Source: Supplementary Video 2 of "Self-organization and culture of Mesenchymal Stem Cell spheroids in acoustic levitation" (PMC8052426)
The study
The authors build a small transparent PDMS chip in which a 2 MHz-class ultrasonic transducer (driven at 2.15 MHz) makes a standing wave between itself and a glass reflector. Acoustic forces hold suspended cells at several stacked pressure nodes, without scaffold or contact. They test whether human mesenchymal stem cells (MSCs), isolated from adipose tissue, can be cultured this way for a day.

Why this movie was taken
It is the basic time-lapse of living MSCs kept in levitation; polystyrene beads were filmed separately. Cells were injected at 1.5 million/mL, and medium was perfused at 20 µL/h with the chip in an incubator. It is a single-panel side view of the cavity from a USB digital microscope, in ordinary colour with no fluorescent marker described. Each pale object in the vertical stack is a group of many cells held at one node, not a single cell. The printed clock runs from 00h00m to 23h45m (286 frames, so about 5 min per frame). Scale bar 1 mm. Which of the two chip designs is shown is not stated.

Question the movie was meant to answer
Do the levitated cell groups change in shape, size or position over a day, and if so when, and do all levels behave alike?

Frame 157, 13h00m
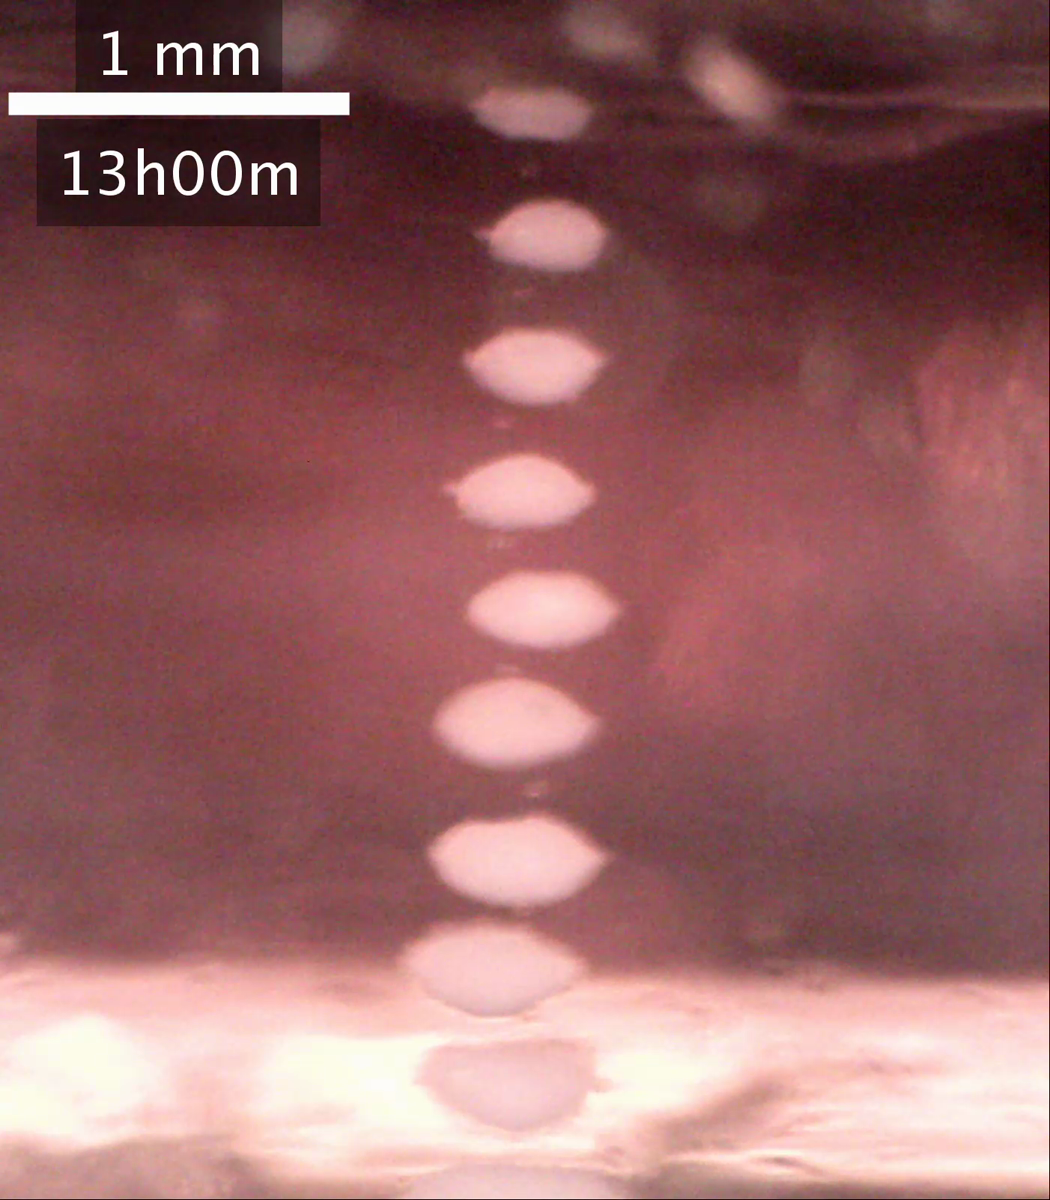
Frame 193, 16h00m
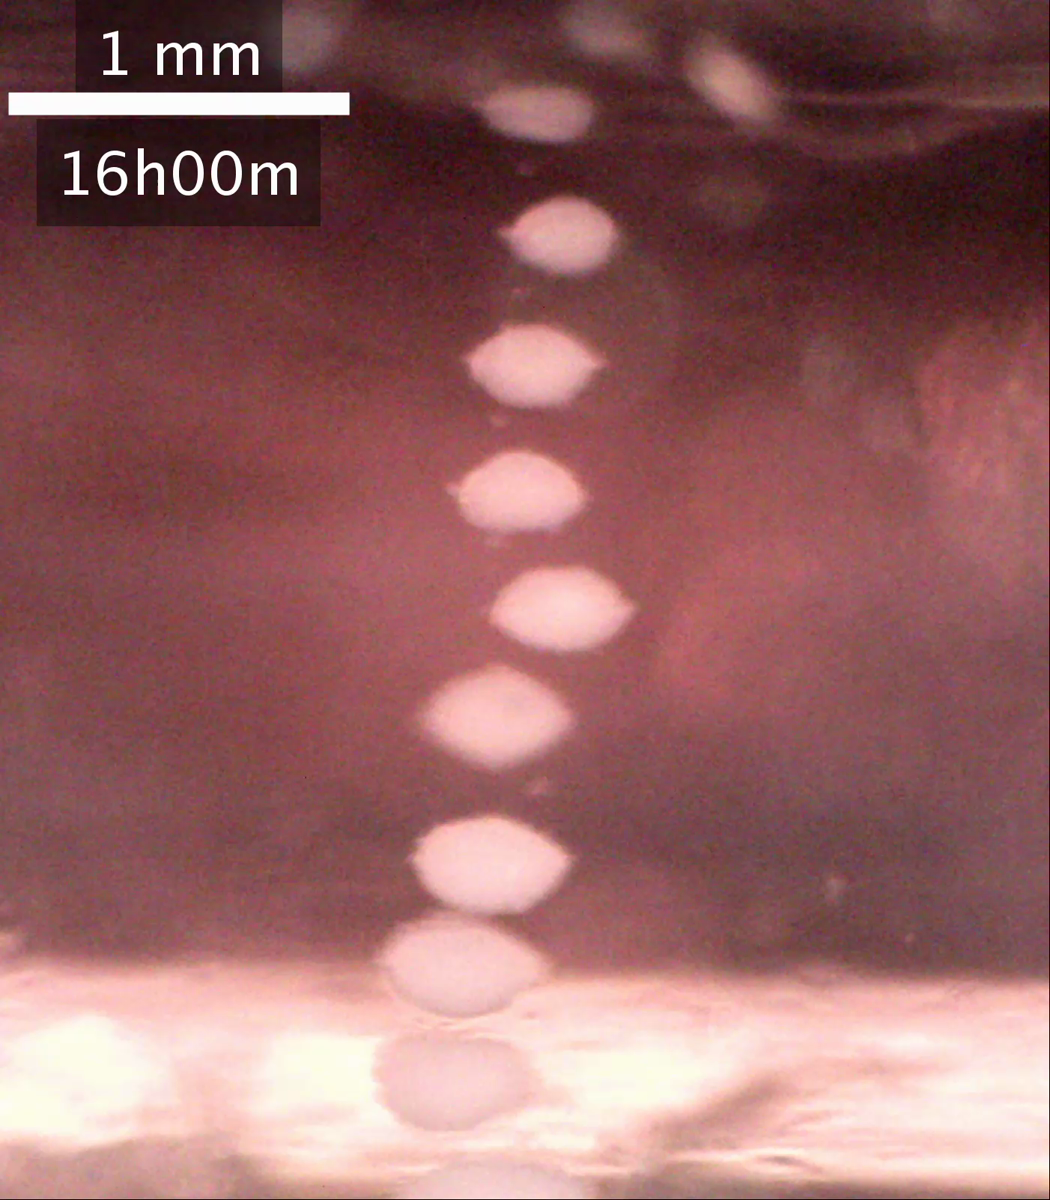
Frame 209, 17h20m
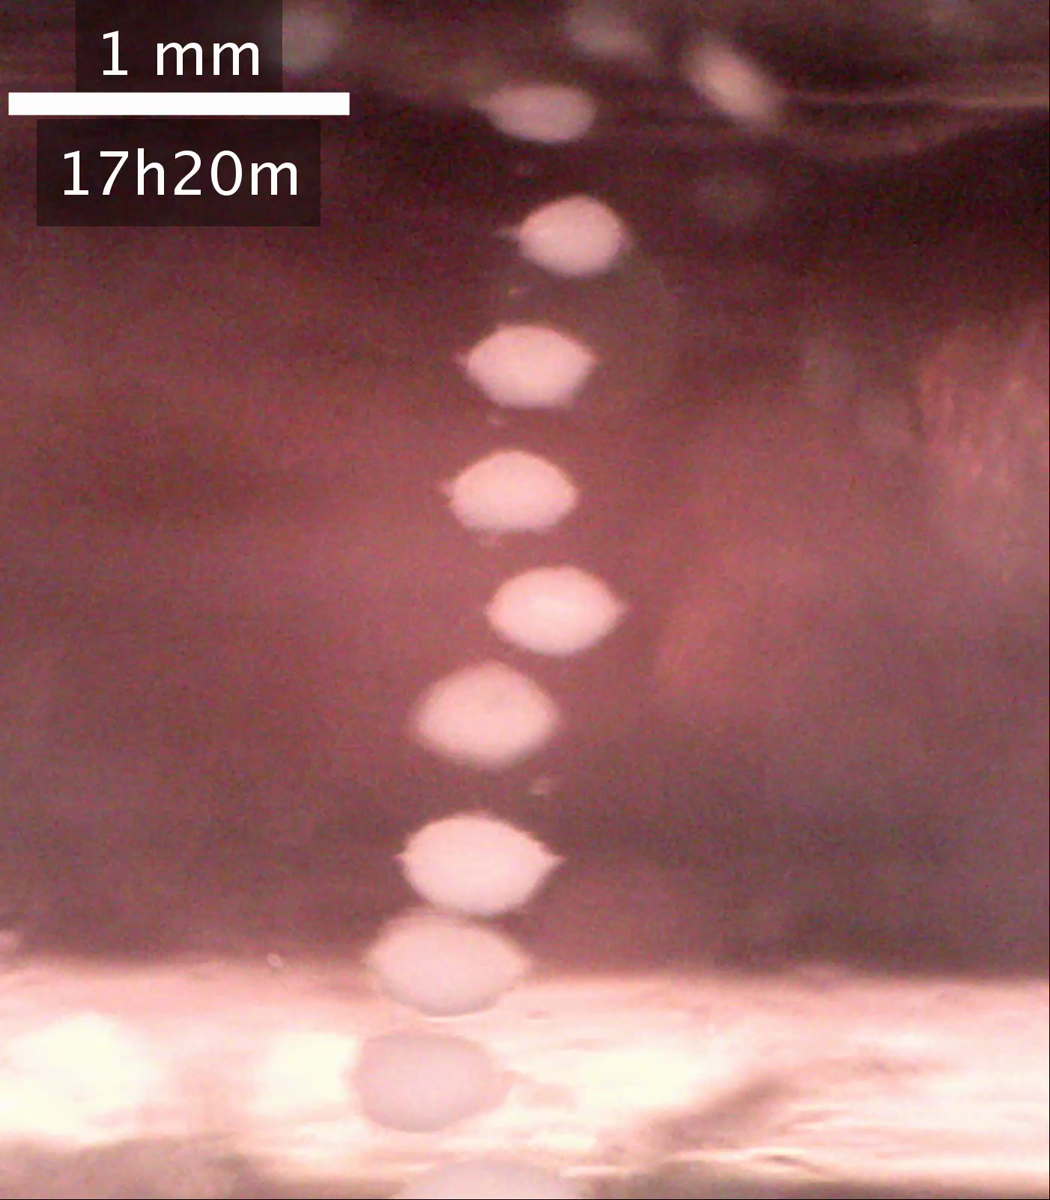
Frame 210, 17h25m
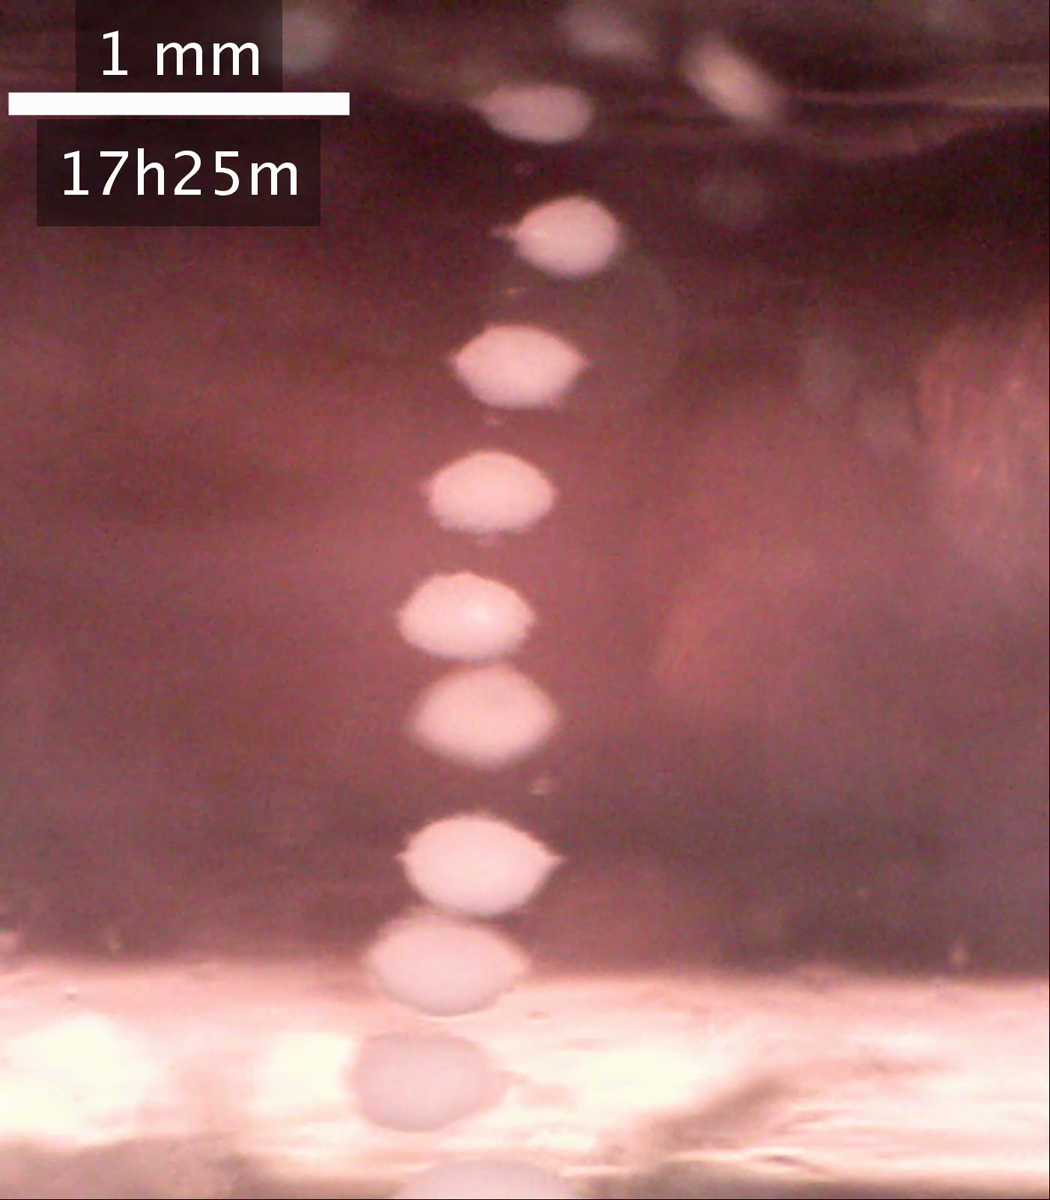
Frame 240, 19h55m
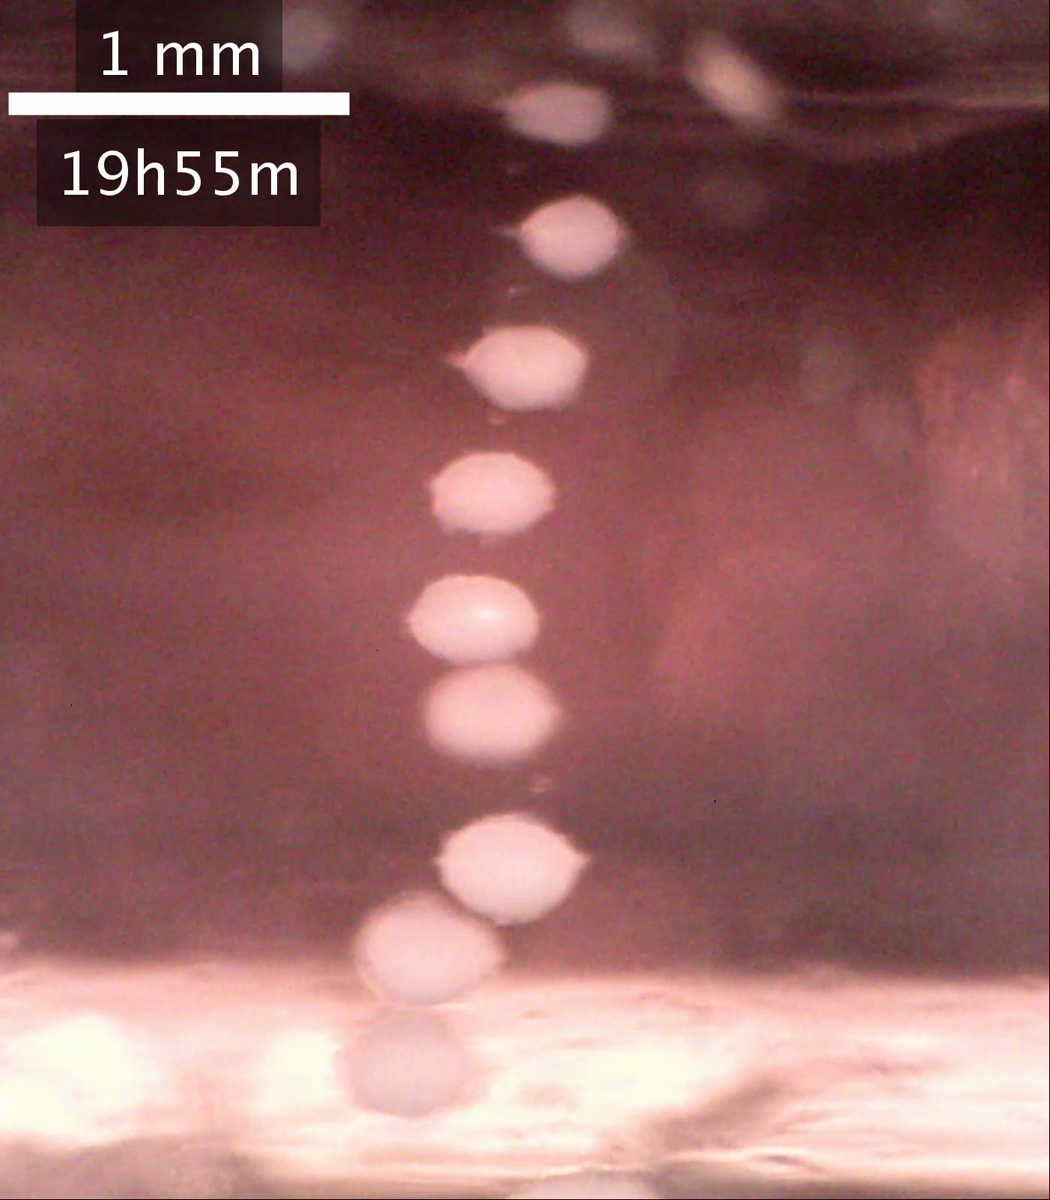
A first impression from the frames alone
Compaction may loosen the trap: aggregates grow almost as thick as the node spacing just when they start to wander. Seen: levels start as thin sheets and end as blunt bodies. By the end the seventh is about 0.34 mm thick and the eighth is about 0.33 mm thick at 19h55m, against a node spacing of about 0.36 mm. Sideways drift, jumps and losses mostly begin after rounding is advanced, and both losses are at the bottom, where the groups began widest. Known: the usual radiation-force picture assumes objects much smaller than the wavelength; as size nears half a wavelength the force can weaken or change sign. Inference: by rounding up, the cells may drive themselves out of the regime in which the trap holds them well. That would limit aggregate size and link tissue contraction to loss. Flow or transducer drift could also explain the timing.

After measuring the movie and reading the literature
Rounded stem-cell clumps start to wander in sound traps
In one day-long movie, sheets of stem cells held by ultrasound round up and later drift, with two of seven measured levels jumping and one clump vanishing, but drifting does not start at one shared thickness, and in a second movie clumps of similar thickness stayed in place all day.

Stem-cell sheets held at stacked sound nodes contract into blunt bodies, and later they wander. The proposal was that rounding drives them out of the trap as they become nearly as thick as the node spacing. The decisive available test went against that: the bodies do not start to drift at a common thickness, and near-spacing thickness is not enough to lose one.

What is seen: all 7 measured levels thicken, from 0.09-0.17 mm to 0.17-0.28 mm by 17 h. Level 7 reaches 0.31-0.32 mm; levels 8 and 9 are about 0.3 mm by eye, against a spacing of about 0.36 mm. All 7 are still at 6-9 h and all later move. Two of 7 jump, in three events, and 1 of 9 levels in view vanishes, between frames 249 and 250. A tenth body leaves the image edge and cannot be scored. Fixed background is stable after 10 h, so the sideways motion is real.

What fails: five levels start within 10.8-11.9 h at 0.144-0.241 mm, a shared time more than a shared thickness. Levels 3 and 4, thicker than levels 1 and 2, move least by 17 h. Thickness and excursion are not clearly related there (rho 0.45, p=0.31); they are in Video 3 (rho 0.76, p=0.027, n=8). Yet in Video 3 two levels begin to drift during contraction, and the thickest, near the node spacing, make no large jump and are not lost in 24 h. Thin bead layers hold for 93 h in the four layers that could be tracked well, but beads are not cells.

What is untested: cause. A volume-averaged force estimate with assumed cell properties keeps the axial force restoring but lowers sideways stiffness, to zero between 0.30 and 0.38 mm. That makes a gradual loosening possible; it does not show it. Drift of drive or temperature would also explain the common start and was not logged. Neighbours move together in two of three jump events, without a consistent pattern. Movies with contraction blocked, or with other loading or frequency, do not exist here.

The paper reports the contraction and its Fig. 1b shows the crooked stack, but the text read discusses neither wandering nor loss. A size limit for levitated MSC spheroids was already simulated (PMC10197840), and weaker force on wavelength-sized bodies is known (PMC6190359). What remains is one filmed example with a plausible but unproved link.

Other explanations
1. Change in the field over time, such as drift of transducer, temperature or resonance (about 28%). For: five levels start within about an hour of each other, and in 2 of 3 jump events several levels shift together. Against: directions differ; levels 3 and 4 stay still then; beads hold for 93 h in a separate run. Drive and temperature were not logged, so it is not excluded.
2. Strict thickness threshold near the node spacing, as first proposed (about 10%). For: levels 6 and 7 are the thickest of the seven and move far; level 9 was about 0.3 mm when lost. Against: onset at 0.144-0.241 mm; level 8 about as thick and kept; Video 3.
3. Flow or streaming (about 10%). The authors chose flow and amplitude to avoid disturbance. Opposite directions argue against uniform flow, not against streaming rolls.
4. Interaction of stacked bodies alone, by secondary radiation force or cell strands (about 10%). For: pairs 5-6 and 7-8 end overlapping in view; some jumps are shared. Against: coupling differs between the three events; touching cannot be told from overlap.
5. Camera or segmentation artefact (under 3%): excluded for late sideways motion by background registration.

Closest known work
Nearest opened: PMC10197840 (passages). Human MSC spheroids levitated at 1.6 MHz; simulated particles of 300 um or more do not stay levitated, smaller ones do. Same: a size limit for levitated MSC spheroids. Different: simulated particle paths over 0.1 s, not a filmed sheet that contracts and then wanders.
PMC6190359 (opened, passages): force on bio-particles falls and the force map changes as size nears the wavelength; force integrated over particle volume, as in my estimate. Different: no aggregate, no escape.
PMC6266922 (opened, passages): review; a levitated cartilage aggregate moves sideways under frequency sweeps, so the motion is driven from outside.
PMC12053053 (opened, passages): aligns 140-340 um spheroids near 660 kHz; no escape seen in the passages.
PMC6680761, PMC7074662 (abstracts only): secondary forces between small particles or cells.
PMC8052426: the source.
Left as new: only the filmed course of wandering after rounding in one MSC stack, with one clear loss, and a lateral-before-axial weakening suggested by an estimate.

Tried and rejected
Common onset thickness: rejected in both MSC movies. Movement of all nodes over 1.5-9 h: rejected, background moves too. Axial force reversal at observed sizes: not expected (estimated zero at 0.51 mm). Level-7 heights of 0.35-0.37 mm: rejected as merged segmentation. Neighbour shifts that fall with distance as a general rule: rejected, 1 of 3 events. Video 3 last-frame shift: excluded, debris moves too, so probably the image or chip moved. Lower bead layers: side positions unreliable. Bottom body as mirror image of level 9: unlikely, it outlasts level 9 and moves the other way late on.

